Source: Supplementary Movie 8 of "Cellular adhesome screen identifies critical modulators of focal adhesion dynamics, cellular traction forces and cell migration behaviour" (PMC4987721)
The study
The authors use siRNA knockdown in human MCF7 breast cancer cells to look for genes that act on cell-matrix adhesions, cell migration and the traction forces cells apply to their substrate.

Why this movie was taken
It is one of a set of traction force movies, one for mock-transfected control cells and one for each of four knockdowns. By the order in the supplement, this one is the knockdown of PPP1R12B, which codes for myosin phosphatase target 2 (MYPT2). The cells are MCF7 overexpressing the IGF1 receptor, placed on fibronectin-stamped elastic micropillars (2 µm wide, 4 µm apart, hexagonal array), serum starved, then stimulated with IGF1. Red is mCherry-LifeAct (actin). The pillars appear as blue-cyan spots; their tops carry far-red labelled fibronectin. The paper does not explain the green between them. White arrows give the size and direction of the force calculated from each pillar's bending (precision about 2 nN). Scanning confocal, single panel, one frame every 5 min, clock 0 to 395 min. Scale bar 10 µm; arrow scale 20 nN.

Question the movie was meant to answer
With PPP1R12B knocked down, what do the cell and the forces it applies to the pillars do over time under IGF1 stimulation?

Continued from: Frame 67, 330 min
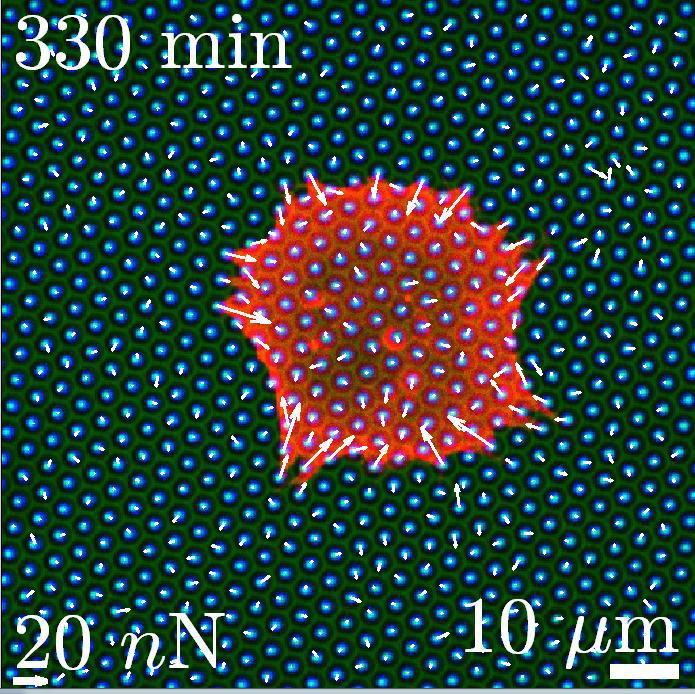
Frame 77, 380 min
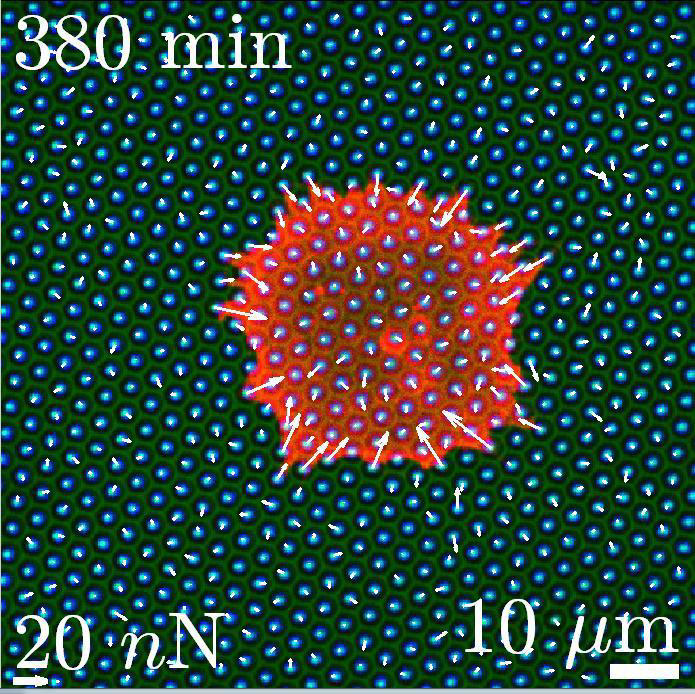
The cell turns a contractile edge into a protrusive one. The inward-curved margin between the left lobe and the lower-left corner fills with actin from about 355 min, and a new point there bends its pillar inward at about 11 nN by 365 min and 23 nN by 380 min. Two neighbouring lower-left pillars ease over the interval, from roughly 29 to 24 nN and 27 to 22 nN. The bundle that spanned this gap may have been re-anchored midway, splitting its load, but the first of them had already eased by 345 min, before the new point pulled, so this is only partial support for load sharing.

The lower edge keeps strengthening: one pillar rises from about 15 to 24 nN and the one nearest the right from about 31 to 34 nN. Beyond it, the slender lower-right tip pulls once more, at about 16 nN near 340 min, then withdraws and its outermost pillar returns to background; the thin lower-left tip also disappears. The left lobe's main pillar holds near 30 nN.

The cell becomes more compact and evenly rimmed with short, pulling points, but does not travel. Strong pulling persists, though a role for MYPT2 loss still requires the control.

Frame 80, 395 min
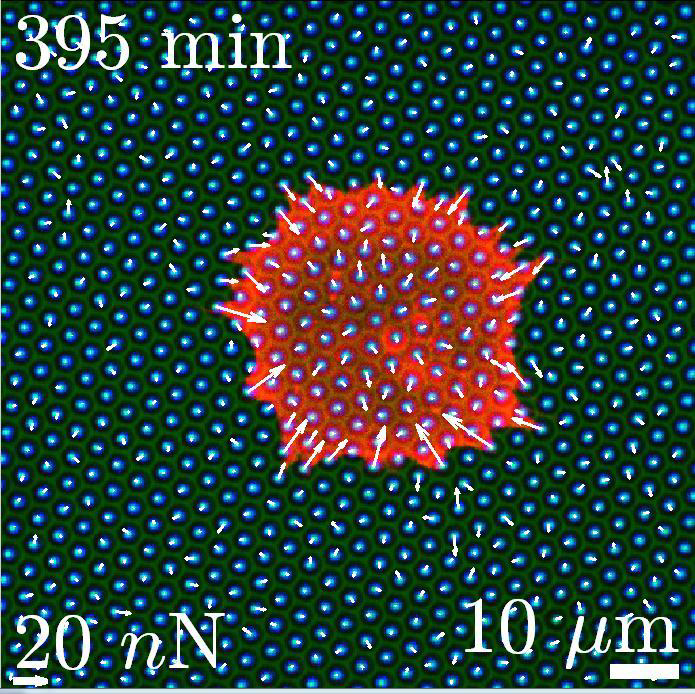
The cell holds its grip in place, with small local gains and losses. The new anchor between the left lobe and the lower-left corner strengthens slightly, from about 23 to 27 nN. An upper-left pillar rises from roughly 10 to 18 nN, probably as adhesions there couple more firmly to myosin. Near the upper right, one top pillar eases from about 25 to 18 nN, and the outermost corner pillar slips only from about 17 to 14 nN, too little to call release. The lobe's main pillar and the strongest lower pillar hold near 30 and 34 nN.

Over the whole movie, this PPP1R12B-knockdown cell keeps pulling inward and exchanging adhesions at its rim without clear travel. Peak force is lower than the early 47 nN, and summed pulling is roughly a tenth below its starting level, so weakened myosin dephosphorylation, if achieved, did not produce runaway contraction here. One cell without the control cannot show whether the knockdown raised or lowered force.

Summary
This MCF7 cell holds fibronectin-topped pillars through adhesions, which link to actin bundles that myosin II presumably tensions. Forces point inward and concentrate at the rim, while central pillars stay near background. At 0 min a few corners, joined by inward-curved edges, carry most of the load, peaking near 45 to 47 nN in the first 10 min. The cell then repeatedly extends actin, grips a pillar and pulls: at the lower right by 10 min, the upper right by 20 min and the lower left by 40 min. Some older anchors unload as newer ones strengthen, while others keep or gain load. A left lobe forms by 120 min and pulls at about 33 nN by 145 min, without advancing. Spread area grows from about 1500 to 1620 µm² by 160 to 200 min, summed inward force rises by roughly 10 to 15%, and both then decline. From 230 min renewed protrusion breaks up the smooth lower edge, and between 280 and 380 min the overextended right corners withdraw. By 395 min the cell is rounder, with many short pulling points and a peak near 34 nN. It never clearly travels; its centre shifts by only 1 to 2 µm.

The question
The movie answers the question partly. It shows clearly what this cell does: it keeps pulling inward for 395 min, turns over adhesions around its rim and stays in place. The frames at 0, 40, 120, 230 and 395 min show this, including the gradual loss of its strongest anchors. Sustained runaway contraction and general relaxation are both absent. The movie alone cannot show what PPP1R12B knockdown changes. The paper's single mock-control movie differs from the start: that cell begins compact, at about 820 µm², and pulls weakly, then spreads to about 1500 µm² by 250 min, with peaks of 40 to 46 nN. Peak force here is therefore within the control cell's range, but one cell each, in different starting states, cannot establish an effect. There is also no measure of knockdown or light-chain phosphorylation. MYPT2 is known mainly as a striated-muscle subunit (PMC10851227), and in heart MYPT1 is expressed beside it (PMC9418503), so little effect would not be surprising. Nor can the movie isolate the IGF1 response, since no unstimulated period is identified. Forces below about 10 nN are uncertain because some cell-free pillars show similar arrows.

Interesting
First, pulling follows spreading. Summed force over pillars above 8 nN goes from about 620 nN at the start to 710 nN at 160 to 200 min and 570 nN at the end, as area rises and falls. Pillars above 30 nN drop from about four to one or two, while those at 10 to 25 nN stay near 23, so the strongest corners are lost without a lasting gain in moderate anchors. Confidence is moderate, as overlapping arrows blur the sums. Confining cells on fibronectin islands of fixed area would test whether area sets force.

Second, new anchors can gain load before older neighbours release (lower left, 25 to 40 min), exchange it with them at once (left lobe, 130 to 140 min) or pass it inward (lower right, 60 to 75 min). But some new anchors add load without relieving neighbours (lower left, 40 to 55 min). Shared actin bundles could explain the exchanges. Confidence is moderate; cutting one bundle by laser and measuring neighbouring pillars would test it.

Third, thin actin processes often precede filling-in and pulling, but others extend and withdraw over the same pillar (lower right, 75 to 95 min) before one fills in (by 130 min). They may be filopodia that probe for anchorage, with only some adhesions maturing. In fibroblasts, filopodial adhesions matured only where the nearby lamellipodium cyclically protruded and retracted (PMC4167701). Confidence is low to moderate, as focus varies. Faster imaging with myosin-10 and paxillin markers, then disrupting filopodia, would test whether they guide new anchors.

